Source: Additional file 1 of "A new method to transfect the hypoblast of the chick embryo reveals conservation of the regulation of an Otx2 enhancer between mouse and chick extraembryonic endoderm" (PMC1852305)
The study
The authors test lipofectamine as a way to put DNA into the hypoblast, an extraembryonic tissue layer of the early chick embryo, so that gene activity and regulation can be studied there.

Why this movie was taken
To follow reporter activity over time in a living embryo. The hypoblast of a pre-primitive-streak embryo (stage XII-XIII) was dissected off, placed in transfection medium with pCAB-Luc (firefly luciferase driven by the chick beta-actin promoter with a CMV enhancer), returned to the same embryo and cultured at 38°C (modified New culture) with luciferin. Luciferase was chosen because it is active sooner after translation than fluorescent proteins. Light was recorded with an imaging photon detector. Coloured pixels show light intensity, blue least and red most; the grey image beneath is presumably the embryo in brightfield. Single panel, covering 12 h immediately after transfection, 90 frames (about 8 min apart if evenly spaced). No scale bar, clock or orientation is given.

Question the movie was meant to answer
Is there luciferase signal after transfection and, if so, when and where, and how does it change over time?

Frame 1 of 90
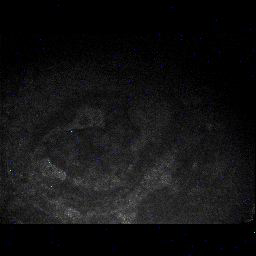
The chick embryo here is a flat disc, in New culture carried on the vitelline membrane freed from the yolk. It is made of the epiblast, which will form the whole body, and the hypoblast, a thin extraembryonic sheet on its ventral side. In other work, the hypoblast secretes Nodal antagonists such as Cerberus, which restrain primitive streak formation until endoblast displaces it anteriorly. Here the hypoblast was lifted off, exposed to lipid-DNA complexes and returned, so the experiment asks whether its cells can express introduced DNA while back in place.

To glow, a cell must take up the complexes, probably by endocytosis, release plasmid to its nucleus, then transcribe and translate luciferase. The enzyme oxidises luciferin using ATP and oxygen, so light reports living, expressing cells. In cultured mammalian cells, luciferase activity halves in anything from about 2 h in 1 mM luciferin to about 2 days in dilute luciferin (PMC5117186), so the light may lag well behind current synthesis.

At the start, the hypoblast shows no detectable expression. The few weak photon counts are scattered and also fall beyond the embryo image, as expected of detector background. This fits plasmid still in transit or enzyme below detection. The paler, uneven arcs around a darker centre are probably yolky area opaca around the area pellucida, but the graft's edges and the embryo's axis cannot be identified.

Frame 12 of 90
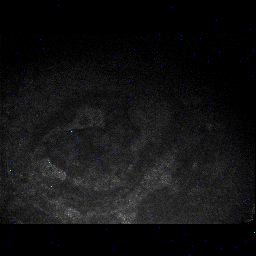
Hypoblast cells probably begin to make detectable luciferase within this interval, although this frame appears to deny it. In the exposure just before this one, two small clusters of faint counts lie in the dark central area, probably the area pellucida, where there were none at the start. This frame then returns to the first exposure: its faint counts and tissue outline are the same as at the beginning. Independent counts arrive at random and would have been redrawn, so one image is being shown repeatedly, and the apparent return to darkness is not the cells falling silent.

The nominal hour and a half is therefore not a measure of how long the cells stayed dark. First light appears in the second distinct exposure of the movie, and the time between the two is unknown. In other cells, lipid-delivered plasmid needs typically a few hours to leave endosomes, reach the nucleus and yield enough enzyme to detect; luciferase can be seen early because little enzyme is needed.

The tissue image in that exposure also differs, with the pale mass inside the ring and the yolky tissue around it changed in shape, so the embryo was already moving.

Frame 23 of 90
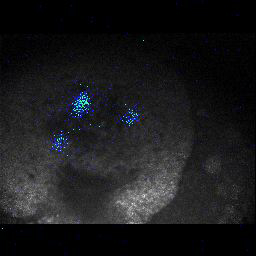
Hypoblast cells are now making luciferase, in discrete groups rather than across the whole sheet. Two weak foci arise within the darker central area, probably the area pellucida, and brighten gradually; a third appears later, nearer the yolky tissue. One of the original pair pulls ahead until it is two to three times as bright as its partner, which argues against a simple change in exposure or luciferin supply and suggests groups differing in plasmid uptake, nuclear entry or health. The dark regions may lack plasmid or enough enzyme to detect. Each focus could be one or many cells, since the detector does not resolve them.

The groups drift slowly away from the yolky tissue, until all three suddenly jump the same way and become about four times brighter in a single step. They then dim and move slightly back. Neighbouring exposures here usually share some background counts, but none are shared across the jump. The movie has therefore probably skipped to a later exposure, and the jump is neither cell migration nor a burst of synthesis.

The refreshed tissue images show the embryo changing: its outer margin becomes smooth and spreads outward, and a broad dark area opens between two masses of granular, yolky tissue at one side.

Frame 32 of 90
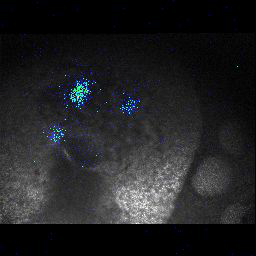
The three groups of hypoblast cells go on accumulating luciferase and moving away from the yolky tissue; the dip and recovery seen on screen is not something the cells did. From the earlier jump up to the return of full brightness, the light exposures run in reverse order. Read backward, the light rises smoothly and every group moves steadily forward, joining the weaker exposure before this stretch to the brighter one after it, and the background counts shared between neighbouring exposures match up in the same way. The tissue images beneath meanwhile run forward.

In the corrected order, the two established groups roughly triple their light over about an hour and a half and the third climbs from near background to rival the weaker of them. A shared rise like this fits continued transcription and translation from plasmid already in nuclei, although better oxygen or luciferin supply could contribute. No tilt, loss of focus or fall in ATP is needed. The groups separate only a little as they go.

The dark area at the yolky side becomes narrower at its leading end and extends toward the groups, with a thin bright line along its edge. It could be the early primitive streak, which starts broad at the posterior edge, but a fold or gap in the tissue could look similar. Sparse counts lie over it and may be a fourth, weak source.

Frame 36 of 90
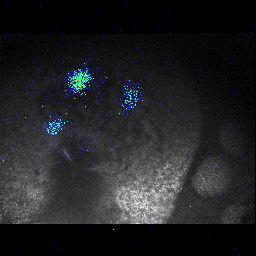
The three groups of hypoblast cells are probably still accumulating luciferase, with synthesis outpacing loss of the enzyme. Over a nominal half hour the brightest group gains about a quarter, its core growing denser, and the two weaker groups gain nearly half. This gradual rise fits continued transcription and translation from plasmid already in the nucleus. However, all three rise together, so better oxygen or luciferin supply could contribute. No new compact group appears; sparse counts over the dark area at the yolky side may mark a further weak source.

All three groups also drift steadily the same way, away from the bright, granular, probably yolky tissue, and the brightest travels farthest. The embryo image stays fixed, apparently a held reference, so the light cannot be assigned to new anatomy. Shared drift suggests the whole sheet or embryo is moving. The groups also separate slightly, which could reflect the sheet spreading; independent cell migration is not needed to explain it.

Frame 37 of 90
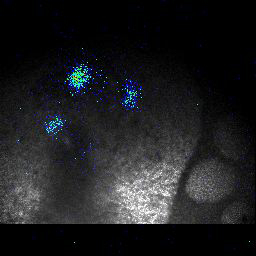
The same three groups of hypoblast cells keep expressing luciferase at about the same level. Their small differences in counts and position are within the noise of photon detection, so the steady rise noted before neither continues nor reverses measurably here.

The informative change is in the tissue image, which has been refreshed. The dark area beside the yolky tissue has become a narrower band, and its tip and the thin bright line along it lie further toward the glowing groups, the direction the light had been drifting. The light itself barely moves, so the held image is only now catching up. A band that starts broad at the yolky edge, then narrows and lengthens into the disc, would fit the primitive streak, which in other work extends anteriorly from the posterior edge over about 12 h (PMC2868022). If so, the glowing hypoblast lies ahead of it and beside its tip. A fold or shadow remains possible, and softer focus limits the comparison. The outer margin has shifted little, so the interior is deforming rather than the whole embryo sliding.

Sparse counts recur over the band in both frames; another weakly expressing group there is possible but unproven.

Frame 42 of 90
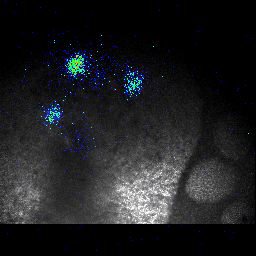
A fourth, weaker area of hypoblast is probably expressing luciferase too: sparse counts over the dark band recur frame after frame and become more numerous, though unevenly. The light is diffuse rather than having a dense core, which would fit a few low-expressing cells spread across the sheet, or cells lying deeper or out of focus. This strengthens the tentative fourth group. Scattered counts between the two upper groups also increase, but could be scattered light from them.

The two weaker established groups each gain roughly a third while the brightest gains only about a tenth, so synthesis still at least matches enzyme loss and the weaker groups are catching up.

The three established groups drift steadily in the same direction, at similar speed, over a nominal 40 minutes, while the tissue image is held. Such parallel motion suggests the sheet or whole embryo is being carried, not cells migrating individually. The two upper groups separate slightly, perhaps through tissue spreading. If the dark band is the primitive streak, this drift is anterior, as expected of hypoblast being displaced by endoblast (PMC7058932), but the band's identity is a guess.

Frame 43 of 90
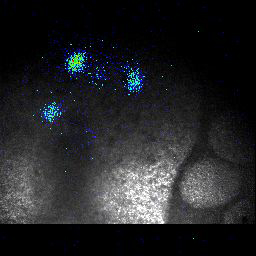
Luciferase-expressing hypoblast cells keep glowing in the same three groups at about the same level, so enzyme production still roughly balances loss. The fourth, diffuse area loses about half its counts, but its light had already swung this much between earlier frames, so this is ordinary fluctuation near the detection limit rather than silencing. The sparse light between the two upper groups persists, perhaps from another weak group.

The new tissue image suggests deformation, not simple sliding. The dark band has lengthened again, its tip reaching further between the glowing groups, while its broad base has narrowed; elongation with narrowing is what a growing primitive streak does in other work. The rounded, granular body just outside the embryo's margin has swollen and now presses closer to the yolky tissue, leaving a narrower cleft between them. It is separate from the margin, so it is probably yolky material or detached tissue rather than a fold of the embryo, but its identity is uncertain. Meanwhile the glowing groups move only slightly, mostly away from the yolky tissue. The held image compresses the earlier movement into one step.

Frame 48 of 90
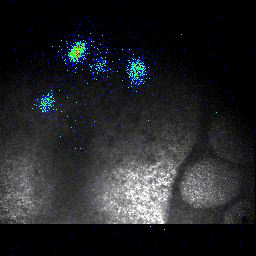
Another small group of hypoblast cells has probably reached detectable luciferase expression, between the two groups farthest from the yolky tissue. Its sparse light gathers into a distinct cluster that persists and travels with its neighbours, making my earlier scattered-light explanation less likely. The brightest group and the group beyond this cluster also gain light, while the group on the opposite flank does not. Such unequal change points to local differences in enzyme synthesis, perhaps reflecting plasmid dose or cell health, rather than a shared rise in luciferin, though focus could contribute.

The diffuse area over the dark band regains counts, then thins again, as weak expression near the detection limit would.

All the groups keep drifting away from the yolky tissue at similar speed, ahead of the dark band and to either side of its tip, and the two flanking groups also move apart. The sheet is probably being carried while spreading modestly. Blastoderms spread as their edge cells crawl over the vitelline membrane in other work (PMC9490332), and displacement ahead of a forming streak would also move hypoblast this way.

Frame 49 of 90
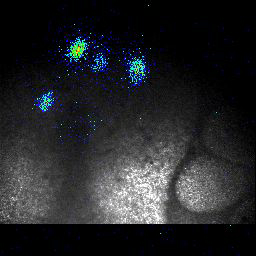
The hypoblast keeps expressing luciferase in the same groups, with no gain or loss beyond photon noise. The recently detected small cluster persists between its two brighter neighbours, supporting a real, weakly expressing group. The diffuse area over the dark band regains some sparse counts, as expected near detection.

The refreshed image shows the embryo and its surroundings still deforming. The dark band has advanced a little further into the disc as a narrower strip, keeping behind the glowing groups that lie ahead of it, which supports the guess that it is the primitive streak extending. The rounded body outside the margin has moved further toward the granular, probably yolky tissue and enlarged slightly, while that tissue's facing edge has drawn back and now curves around it. The matching contours suggest that one is pushing against the other, though the image cannot show which drives it, and the change probably accumulated while the image was held. The glowing groups shift only slightly, away from the yolky tissue and across the rounded body's motion, so stretching or bending fits better than rigid sliding of everything together.

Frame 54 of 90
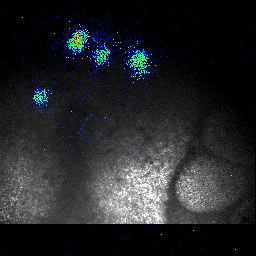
The hypoblast cells in the small, recently detected cluster are probably accumulating luciferase quickly. The cluster starts as loose, weak counts and gains a denser core over a nominal 40 minutes. The group on its far side from the brightest one also gains light, while the brightest changes only slightly and the flank group nearest the yolky side does not gain. A shared rise in luciferin or oxygen would lift them all, so the groups are more likely at different stages, with late-lighting cells still building up enzyme and others nearer a balance of synthesis and loss. Local focus could contribute. The diffuse area stays near the detection limit.

The groups keep moving away from the yolky tissue, but no longer in parallel: the flank group veers outward, widening its distance from the others, and the small cluster also separates from the brightest. Its spacing from its other neighbour hardly changes. This uneven separation suggests regional stretching of the sheet rather than simple carriage or uniform magnification, although tilting or local cell movement remains possible.

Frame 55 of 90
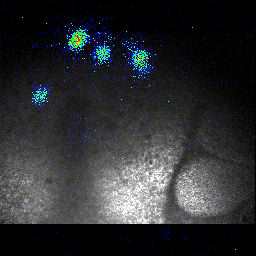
The hypoblast keeps expressing luciferase in the same groups. The newest cluster's light goes on rising, by about a fifth, in line with its recent climb, while the other groups change by no more than the noise; the brightest group's core looks slightly denser. The diffuse area again keeps sparse counts, supporting weak expression near the detection limit. The groups on the side away from the yolky tissue shift slightly further from it, continuing the earlier drift.

In the refreshed image the dark band is now a long, narrow strip whose tip has moved slightly further forward, still behind the leading groups, so the probable streak is still extending but more slowly. Deformation beside the rounded body has slowed or changed direction. Its edge facing the granular, probably yolky tissue has hardly advanced, while its lower margin bulges a little and the upper part of the cleft leans toward that tissue. That fits two surfaces now constrained against each other, with continuing movement bending the cleft or displacing the rounded body sideways. My earlier picture of steady advance and retreat no longer holds here, though changed focus could contribute.

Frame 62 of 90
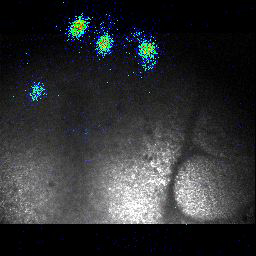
The sheet carrying the transfected hypoblast cells is probably expanding as it moves. Over a nominal 55 minutes the four brighter groups fan apart steadily, with every spacing widening by roughly a tenth, while the faint diffuse area hardly moves. Movement is greatest in the groups farthest from that area, as expected of stretching tissue. In other work, blastoderms spread as their edge cells crawl over the vitelline membrane (PMC9490332), which could carry hypoblast along, although flattening could look similar. I earlier stressed uneven separation; this interval is closer to broad expansion. The refreshed tissue image shows no matching enlargement, only slight displacement and bulging of the rounded body, so simple magnification is less likely. The dark band lengthens only slightly while the leading groups pull further ahead of its tip, so whatever now moves them is not simply the band pushing from behind.

The small, late cluster keeps gaining luciferase, developing a core about as dense as its outer neighbour's, which also gains modestly. The brightest and flank groups change little, so continued synthesis probably outpaces loss only in some groups. The outer neighbour also trails a sparser patch toward the yolky side, possibly a separate, weaker subgroup.

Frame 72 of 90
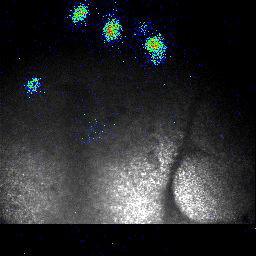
The late-starting hypoblast cluster has caught up with its neighbours, so its cells have probably gone on making luciferase faster than they lose it. Over a nominal 80 minutes its core becomes denser than the originally brightest group's, with most of the gain early. That group meanwhile dims by about 30%, chiefly in the second half, probably because synthesis has fallen below loss, although lying near the edge of the field could cost it some light. The flank group stays weak, and the diffuse area flickers near detection.

The sheet keeps moving away from the yolky tissue, but its spread is uneven. The late cluster separates clearly from the original brightest group but little from its other neighbour, which travels with its sparse patches as a unit. My earlier reading of broad, even expansion now looks too simple; regional stretching fits better.

The refreshed tissue image shows the dark band as a well-defined narrow strip whose tip has come level with the flank group, leaving that group beside the probable streak and the others ahead of it. In other work, displaced hypoblast ends in an anterior crescent around the streak (PMC7058932), and the glowing groups now lie along such an arc. A dark notch in the granular tissue and the rounded body's extending lower margin show that the surroundings are still deforming while the cleft stays nearly fixed.

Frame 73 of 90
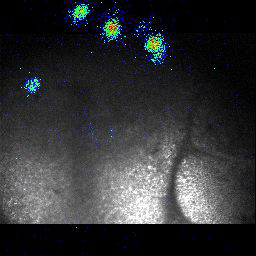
The hypoblast keeps expressing luciferase in the same groups, with no net change in enzyme that I can separate from photon noise. The late cluster's core stays as dense as before, its neighbours hold, and the original brightest group looks only slightly weaker. The diffuse area again drops to a few counts, as expected near detection. The two upper groups nearest the flank group shift slightly further from the yolky tissue, continuing the earlier drift.

The refreshed image shows the granular, probably yolky tissue changing locally: its projection beside the cleft is fainter and appears shorter, and the dark notch has softened into an oblique band. That could be yolk-laden tissue folding or sinking as the sheet stretches nearby, though focus could contribute. The cleft and lobe edge barely move, so the lobe is not obviously advancing. My earlier reading of the notch as ongoing deformation is therefore less secure; it may be a shallow, changeable fold.

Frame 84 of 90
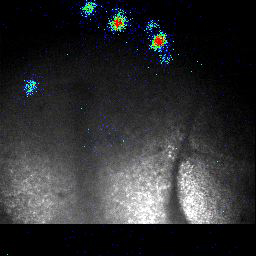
The hypoblast groups are now diverging in luciferase output. The late cluster and its outer neighbour develop denser cores over a nominal 90 minutes, the outer neighbour mostly in the second half. Their halos shrink and their total displayed light does not rise, so cells drawing together, or sharper focus, could be concentrating the same light. Saturated cores could hide a modest gain, so synthesis roughly matching loss is the safest reading. The originally brightest group shrinks and dims by about a third, which fits synthesis falling below enzyme loss as plasmid is lost or silenced, although it now lies at the field edge and is probably partly cut off. The flank group falls by about a third, recovers partly and ends somewhat weaker.

The outer neighbour's sparse patches now separate clearly from its core and shift further than it does, so they are probably distinct cell groups; my description of them travelling as a unit no longer holds. The originally brightest group also closes on the late cluster while the flank group is left further behind, beside the tip of the dark band. Such mixed approach and separation suggests regional shear or bending of the sheet, with local cell movement possible. The refreshed rounded body, cleft and dark band change only slightly, so the probable streak has almost stopped lengthening at its tip.

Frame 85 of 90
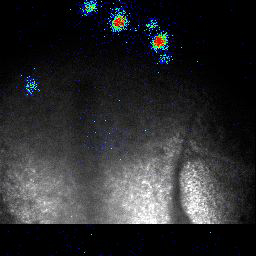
The hypoblast keeps expressing luciferase in the same groups, with no gain or loss that I can separate from photon noise. The late cluster and its outer neighbour keep their dense cores, so the output they recently built up is sustained. The originally brightest group stays weaker at the field edge, and the flank group looks slightly sparser, but one frame cannot establish declining synthesis. Counts in the diffuse area are redistributed rather than clearly increased, as expected near detection.

The refreshed tissue image shows the cleft bending: both walls of its lower part shift sideways together, while its middle hardly moves. That fits the two tissue masses being displaced together, with little sign of the gap closing. The tissue beside the cleft's upper end is more visible, and a cluster of bright grains there has gone; yolk-rich cells may have moved or turned, but changed focus could do the same. The luminous groups barely shift, so this probably reflects deformation accumulated while the image was held.

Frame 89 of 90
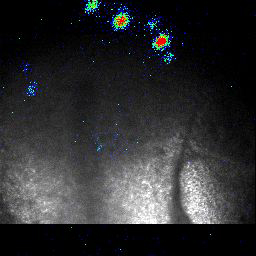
The flank group of hypoblast cells appears to be dividing into two subgroups. Over a nominal half hour its core shrinks and moves toward the yolky tissue, while loose counts on its opposite side gather into a faint patch that persists over the last few frames. The labelled cells are probably spreading apart as the sheet shears beside the dark band, though active migration is possible. The core loses almost half its light, and core and patch together lose about a quarter, so dispersal explains only part of the fall; synthesis dropping below enzyme loss probably explains the rest.

The outer neighbour also loses about a fifth of its light, though its core stays compact, and the original brightest group, already cut off at the field edge, weakens further. The late cluster instead holds its output, so a general shortage of luciferin or oxygen is unlikely and the groups are declining at different times.

The upper groups drift slightly the other way, so my picture of one shared drift away from the yolky tissue no longer covers the flank. The outer neighbour's patches keep their distance from its core. The diffuse area still fluctuates.

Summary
Transfected hypoblast cells glow only after taking up plasmid, delivering it to the nucleus and making luciferase, which then needs luciferin, ATP and oxygen. Returned to its embryo, the sheet is dark in the first exposure. Two faint foci are already present in the second distinct exposure (frame 11), and a third joins them around frame 20. Their light then builds steadily: the dip and recovery seen between frames 21 and 31 arises because the light exposures of frames 21 to 30 run in reverse order. By frame 36 there are three strong groups, and a late cluster is clear by frame 49. It matches its neighbours by frame 72. By frame 89 the late cluster still holds its output, while the flank group has lost much of its light and is splitting, the outer neighbour has begun to fall, and the first bright group has dimmed and is partly cut off by the field edge. Expression therefore persists in patches with different histories, probably set by plasmid dose, delivery and cell health.

Meanwhile a broad dark area at the yolky edge narrows and lengthens into a strip, probably the primitive streak. The groups move away from the yolky tissue, ahead of and beside its tip, spread apart, and end along an arc. In other work hypoblast is displaced anteriorly by endoblast and ends in an anterior crescent (PMC7058932), and the streak takes about 12 h to form and extend (PMC2868022), so the movement probably reflects normal hypoblast displacement together with blastoderm spreading.

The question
The movie answers this well for whether, and partly for when and where. Luciferase signal clearly appears: frame 1 has only background, frame 11 has two faint foci, and frame 36 has three discrete groups far above background. Signal is sustained to the last live frame. It changes locally: a late cluster is clear by frame 49 and has caught up by frame 72; by frame 89 the late cluster holds while the flank is weak. Exact onset cannot be read. Frames 1 to 10, 12 and 90 are one repeated image, so the time between darkness and first light is unknown and may be much shorter than frame numbers suggest; all nominal intervals are approximate. Location is relative to other groups, the yolky tissue and the dark strip, which gives a probable but unproven axis; the graft edges are not visible. Hypoblast origin is inferred from the method; light from neighbouring epiblast cannot be excluded. No untransfected control is shown.

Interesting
First, groups light up and decline at different times: the late cluster rises while the first bright group dims by about 30% between frames 62 and 72. Delivery may be staggered, or the cells may differ in state. I am confident of the asynchrony, not its cause. Fluorescently tagged plasmid with a co-transfected second reporter would separate uptake from expression.

Second, spacing among the three original groups widens about one and a half times between frames 36 and 72 as they travel ahead of the lengthening dark strip, and patches later separate around the outer neighbour and at the flank. This would fit hypoblast displaced during streak formation and stretched into a crescent, but shear, migration or flattening could contribute, and the strip could be a fold or shadow. Tracking membrane-labelled hypoblast and epiblast at fixed scale, followed by staining for a streak marker such as Brachyury, would test it.

Third, late cores become denser as their halos shrink, without a rise in total displayed light. Cells may be clustering, perhaps in a folding sheet, or focus may have sharpened; colour saturation could hide a gain. I am unsure. Confocal stacks with nuclear labels, plus total photon counts per group, would distinguish compaction from focus and from increased synthesis.

